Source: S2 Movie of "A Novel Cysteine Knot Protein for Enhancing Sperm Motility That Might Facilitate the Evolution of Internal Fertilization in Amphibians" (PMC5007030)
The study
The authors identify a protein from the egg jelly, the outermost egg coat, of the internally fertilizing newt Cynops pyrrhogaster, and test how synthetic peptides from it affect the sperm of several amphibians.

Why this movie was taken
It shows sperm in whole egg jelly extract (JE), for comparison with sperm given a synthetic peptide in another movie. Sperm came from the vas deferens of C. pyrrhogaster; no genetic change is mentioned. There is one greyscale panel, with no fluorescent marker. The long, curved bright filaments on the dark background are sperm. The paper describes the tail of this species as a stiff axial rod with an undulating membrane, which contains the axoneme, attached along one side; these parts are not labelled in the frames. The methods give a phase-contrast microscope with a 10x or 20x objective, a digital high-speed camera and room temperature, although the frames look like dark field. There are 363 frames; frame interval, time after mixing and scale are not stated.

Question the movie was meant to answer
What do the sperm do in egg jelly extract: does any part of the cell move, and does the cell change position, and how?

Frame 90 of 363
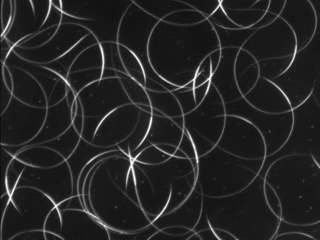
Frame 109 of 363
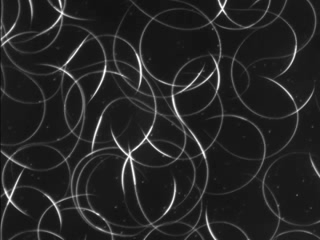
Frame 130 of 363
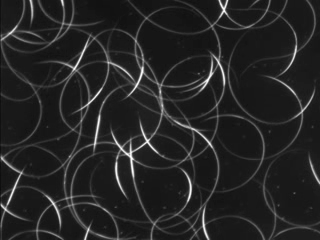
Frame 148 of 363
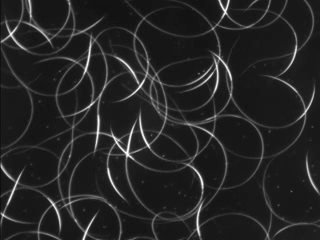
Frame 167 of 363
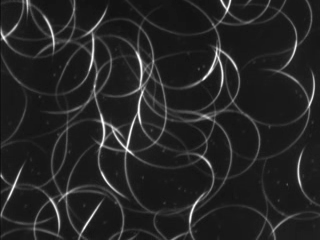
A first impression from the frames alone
A tip-held head goes straight and then reverses its curvature, against the general outward bowing. Seen: around frames 83-94 this head is bent in the same sense as its tail ring. By about 109-135 it is nearly straight. By 156-167 it bows the opposite way, with an inflection near the head-tail junction, while the tip moves little. The other clear tip-held heads (upper-central ring, right-hand cell, later left-centre cell) keep their sign of curvature and swing outward. The notes record sideways bowing here but not the reversal. Inference: this could be compressive buckling, with tail thrust loading a fixed tip until the head flips to a second bent state. It could also be a curved head rolling about its long axis, since a planar curve looks straight edge-on and reversed after half a turn. Elastic recoil to the rest shape would not carry the head past straight into the opposite bend. Overlap with neighbours could supply side force.

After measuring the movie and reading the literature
One stuck newt sperm head reversed its bend
In one newt sperm of four traced, the front of the head stopped moving and the head then went from its usual curve, through straight, to a nearly equal curve the opposite way while its tail kept turning.

What cannot be settled comes first: this is one cell in one focal plane, with no scale, time base or force measurement, so the cause is inferred. Of four heads traced, one reverses its curve; three keep their sign.

Newt sperm in this movie swim head-first along their own curved outline, so a free head normally bends the same way as the ring of tail behind it. The head left of centre does so until about frame 100, with a curvature of about +0.020 per pixel. Its front then stops. Over the next sixty frames it unbends, is straight at frame 130, and by 160 is bent about -0.015 the other way, with an inflection near the neck. A second trace agreed. It is the same object throughout, and no cut, repeat or drift explains it.

While this happens the front half keeps its direction within a few degrees, and the neck and the tail beside it turn together by forty to fifty-five degrees. The tail ring remains open and on the same side. That rules against the whole cell rolling over.

A roll of the head alone is the strongest rival. For it, the curvature changes almost evenly along the head, and both halves cross zero together; this removes an earlier hint that bending began at the neck. Against it, the head should have looked about 1.6 pixels longer as the reversed curve grew from frames 142 to 160. It did not lengthen; it was 0.2 to 0.7 pixels shorter. A focus test was inconclusive. Neighbouring tails cross the target, but the curve had already passed zero before the overlap seen from about 142.

The best reading, at about 70 per cent, is that the front is held roughly in place and direction, and that the tail, still driving around its circle, turns the neck and bends the head like a flexible beam. The front point drifts about six pixels, so the hold is imperfect. Another head doubled its bend in the normal sense (21 to 43). The first reader's flip into a second bent state is not supported, because the change is gradual.

No reversal was seen in sampled windows of the P3 movie. The source paper reports circular swimming and membrane waving; its S2 Fig shows newt heads with an inflection toward the tip, as stills without comment. The nearest known result is shark, skate and ray sperm buckling their elastic heads (PMC11856307). What is left as new is one planar, front-held amphibian head reversing its curve.

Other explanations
1. Roll of the head alone with twist at the neck, about 12%. For: end curvatures nearly equal and opposite; front direction constant; profile changes almost uniformly (95% in one mode, both halves cross zero at 130-131). Against: for a 40 px arc of curvature 0.021, length should grow by about 1.6 px from 142-146 to 156-160, but it fell by 0.2-0.7 px. The focus test is inconclusive: the target's fitted width stays 0.9-1.0 px, but the field-wide width control is contaminated by crossings (median 1.27, upper values at the fit bound).
2. Roll of the whole cell, about 3%: the ring should go edge-on and change sides; it did not.
3. Side force from neighbours, about 12%. For: a neighbour's tail overlaps the target's tail at about 142-160 and a ring crosses the tip at about 106-134. Against: curvature falls from about 100 and crosses zero at 130, before that overlap; the lower ring moved along the head without dragging it.
4. Elastic recoil, below 1%. Identity swap, below 2%.
Simple axial buckling without a turning moment cannot be separated in detail.

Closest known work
Nearest: PMC11856307 (opened, passages). Ray, skate and shark sperm in viscous medium buckle the long elastic helical head and turn; a ray head bent by an entangling tail springs back on release. Same: long elastic sperm head bent by the cell's own tail. New here: an amphibian, planar head with its front held, curve reversed in sign, 1 cell.
PMC12056559 (opened, passages): simulated pinned filaments rotate, or reverse when the region near the pin is also clamped in direction. Same mechanics in principle; simulation of cytoskeletal filaments.
PMC11178357 (opened, passages): gliding cyanobacteria buckle at obstacles; different organism and motor.
PMC4354980 (opened, passages): tethered mouse sperm spin and rolling reverses the sense; no head bending.
PMC5680276 (abstract only): head-tethered human sperm rotate.
PMC4200841 (opened, keyword search): Cynops sperm proteases; nothing on head bending in passages returned.
Searches for newt and amphibian sperm head bending gave no match. Older non-open newt work could not be read.

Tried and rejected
First trace wandered beyond the tip; redone. Early right-cell values in a check came from bad anchors and were replaced by a check. The 'lowerstatic' trace missed its head and is discarded. Tail circle at 142 discarded. The claim that bending clearly starts at the neck is withdrawn: a check hinted at it, but a check shows near-uniform change. The width control for defocus failed to be clean. No exhaustive census of heads, so no frequency is claimed.

